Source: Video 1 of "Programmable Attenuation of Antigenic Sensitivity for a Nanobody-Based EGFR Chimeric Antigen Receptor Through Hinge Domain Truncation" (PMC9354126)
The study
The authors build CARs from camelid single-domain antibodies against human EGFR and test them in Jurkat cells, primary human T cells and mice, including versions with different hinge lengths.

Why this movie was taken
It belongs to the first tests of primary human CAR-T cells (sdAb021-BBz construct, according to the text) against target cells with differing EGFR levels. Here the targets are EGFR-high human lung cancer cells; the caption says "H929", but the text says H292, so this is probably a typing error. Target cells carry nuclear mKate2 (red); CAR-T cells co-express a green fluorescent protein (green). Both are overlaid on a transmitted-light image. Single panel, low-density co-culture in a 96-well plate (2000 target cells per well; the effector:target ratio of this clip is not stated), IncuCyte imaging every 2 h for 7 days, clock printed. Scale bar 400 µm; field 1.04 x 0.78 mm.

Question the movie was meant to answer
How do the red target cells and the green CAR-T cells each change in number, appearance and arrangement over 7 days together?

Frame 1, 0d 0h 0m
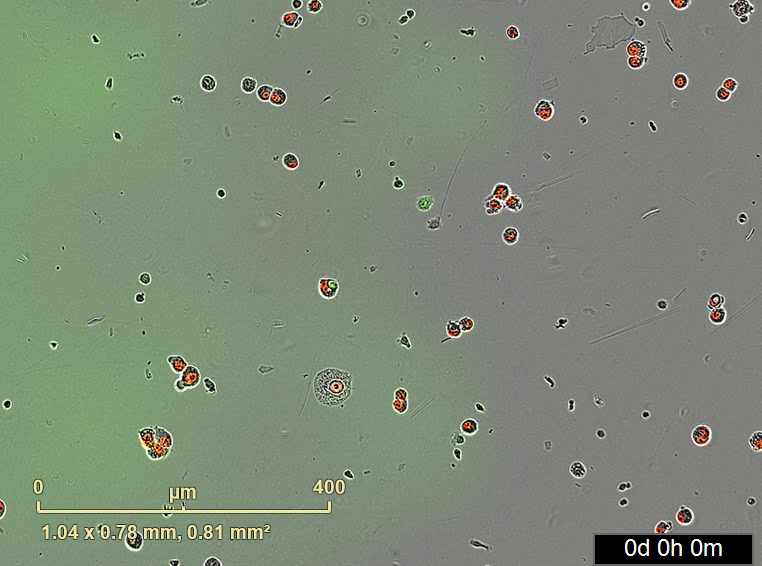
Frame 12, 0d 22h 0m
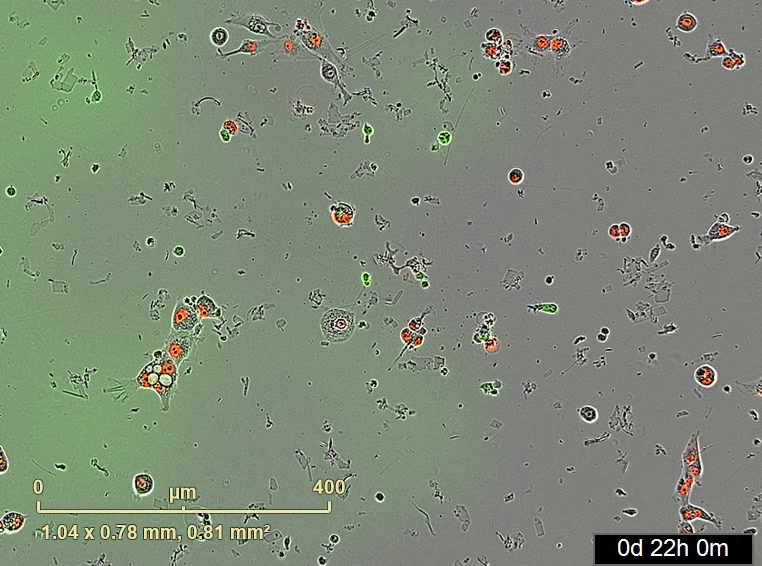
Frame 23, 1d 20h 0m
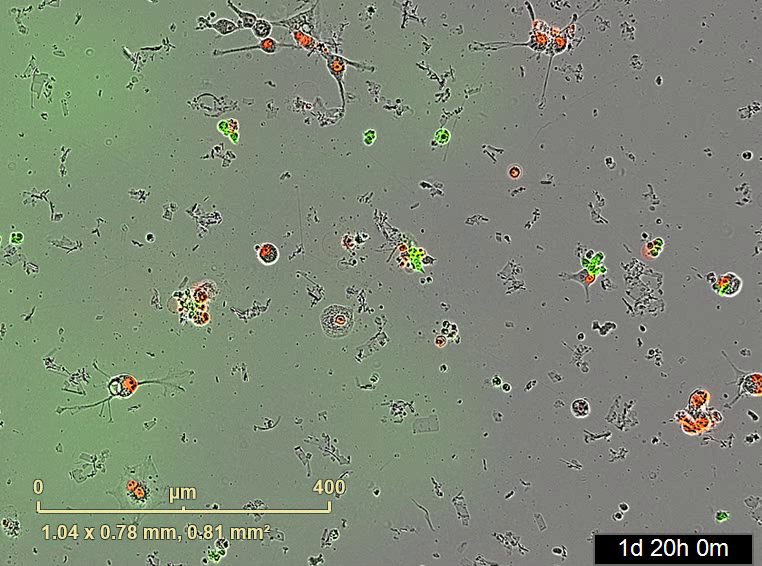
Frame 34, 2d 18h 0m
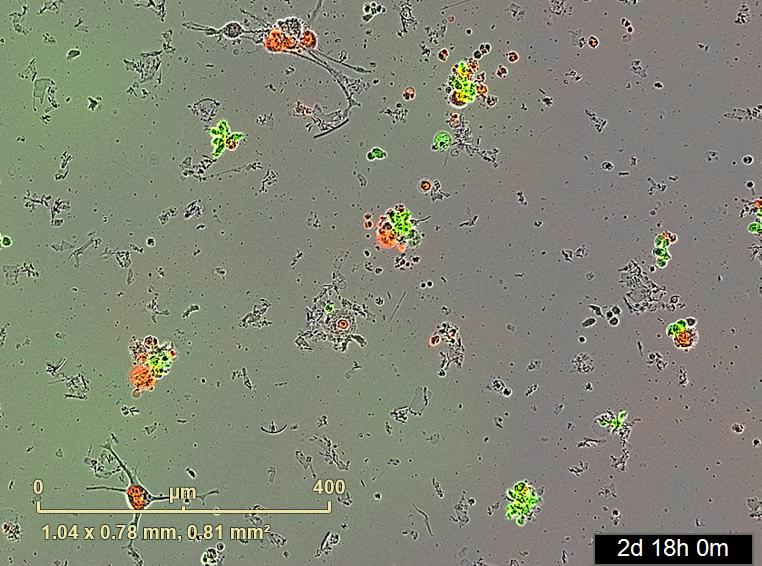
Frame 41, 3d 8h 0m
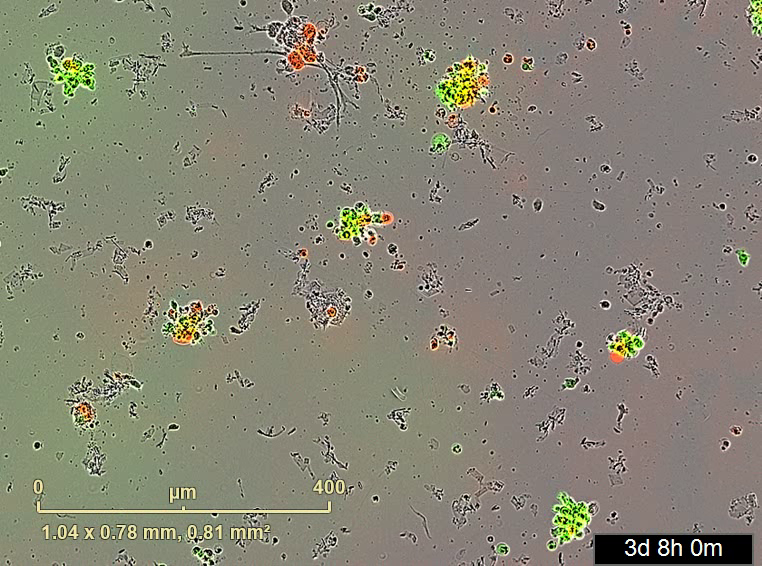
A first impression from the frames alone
Possible cell-in-cell structure: a CAR-T cell held inside a target for about a day. Frames: a GFP-positive body stays inside the outline of one round mKate2-positive target from 0 h to about 24 h. At 8 h it looks like a separate round body with its own bright rim. The target stays round and does not spread as its neighbours do. At about 28 h the target is a bubbled body with no obvious GFP, and by 32 h it is a diffuse mKate2 halo. No GFP-positive cell is clearly released; the nearby GFP cell was already separate. Established knowledge: tumour cells can enclose lymphocytes (heterotypic cell-in-cell, emperipolesis). Inference: this may be an enclosed T cell that died or escaped as its host failed, which would explain why such long 'contact' did not kill quickly. The notes treat it only as overlap.

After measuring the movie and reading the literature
Engineered T cell apparently enclosed in a tumour cell
In one of about 22 lung cancer objects in the field, a green body the size of a T cell stayed within the cell outline for about 22 hours and was probably, but not provably, inside it; the cancer cell burst by 32 hours after other small cells had attached.

Enclosure in depth, viability of the inner cell and cause of host death cannot be tested in this movie, which has one focal plane, 1.37 µm pixels and 2 h steps. What follows concerns 1 of 22 red objects in frame 1.

Tumour cells can enclose lymphocytes, and the first reader suspected this in a round H292 target. The green body is real. In 12 of 12 frames (0-22 h) its corrected green excess peaks at 24-56 grey levels, against medians of about 8-12 in other targets. It is 6-11 µm wide within a 26-31 µm outline, wanders around the host and has no half-maximum area outside the halo ring in 12 of 12 frames. Early on it coincides with a rounded body with its own margin, and the host nucleus lies to one side. Bright vacuoles in H292 and SKOV3 lack such green. One CAR-T cell touching another target visibly protrudes.

Some measurements weaken this. The halo ring is a lenient outline, and at frames 6-8 the body reaches close to it. At frame 7 green overlaps a nucleus. At frame 6 the signal only equals that of the brightest other target, and later other targets exceed it; one of those is a confirmed external contact and another was not viewed closely. I therefore hold enclosure at about 62%, with a T cell resting above or below as the main rival.

The reader's ending needs changing. Green is weaker but visible at 24 and 26 h. From 22 h small GFP-negative bodies, possibly untransduced T cells, sit on the host. The host bursts at 32 h, and faint green lies beside the corpse in four frames from 32 to 40 h. Death inside, escape, or arrival of another dim cell are undecided, as is killing from inside or outside. Slow killing cannot be attributed to enclosure. Staying round is not special. The host shows one red mass to 8 h and usually two nuclei later; failed division is published for such hosts, but overlapping nuclei would look the same.

None of five other movies gave a case in frames 1-6, but none uses H292 and dim cases would be missed. The paper's text passages, Figures 1 and 5 and supplement text do not mention it; other figures were not opened. The nearest opened paper, PMC3610684, already shows immune cells inside carcinoma cells with multinucleation. Only the CAR-T and H292 pairing is left as new, in a single probable example.

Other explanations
1. T cell stably on top of or beneath the host, about 25%. For: no z-sections; reaches the edge at frames 6-8; overlaps a nucleus at frame 7; outline corner at frame 1. Against: no protrusion in 12 of 12 frames despite wandering; own margin and displaced nucleus early; contact B protrudes. Not excluded.
2. Dead T cell or GFP-containing debris taken up before imaging: a sub-case of the best explanation, about a third of its weight. For: dimmer than the brightest free CAR-T cell in each frame. Against: no steady fall over 22 h.
3. Vacuole or overlay artefact, about 4%. For: H292 and SKOV3 form similar phase-bright vacuoles. Against: no green excess in those measured.
4. Autofluorescence or GFP transferred to the target, about 9%. For: dim, and present at the first scan. Against: compact body with its own margin; no second case in 155 object-frames of Video 1.

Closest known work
Nearest: PMC3610684 (passages opened). T, B, NK and LAK cells commonly enter human carcinoma lines in 4 h co-cultures; inner cells rest, degrade or divide; hosts become multinucleate. Same: lymphocyte in a carcinoma cell, host with two nuclei. Differs: no CAR-T or H292 in the passages read; live imaging used NK92MI.
PMC9016064 (passages opened): 24 h imaging of NK92MI in liver cancer cells; most hosts die, fewer than 13% of inner NK cells do. Same: host dies. Differs: NK cells, large sample; here attached cells confound.
Abstract only: PMC3824662 (killer cells die inside target vacuoles); PMC7057271 (hepatocytes enclose live CD4 T cells); PMC9489212 (tumour-in-tumour, resists T cells).
Left as new: only the cell pair, a primary EGFR CAR-T cell and an H292 cell, in one example. Two searches listed no direct report, which is not proof of absence.

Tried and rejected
Background glow through a vacuole: rejected by residual-green controls. Red bleed into green: subtracted. Stage shift mistaken for motion: one 55 px jump between frames 1 and 2. Failure to spread as a special sign: rejected, other round targets exist. Total loss of green at host death: rejected, faint green persists beside the corpse. Repeats: none held up. Host division: not decided; two nuclei separating would look the same. Frame 16 in a check merged the host with a neighbour and was not used. The first measurement script printed nothing and was rewritten.

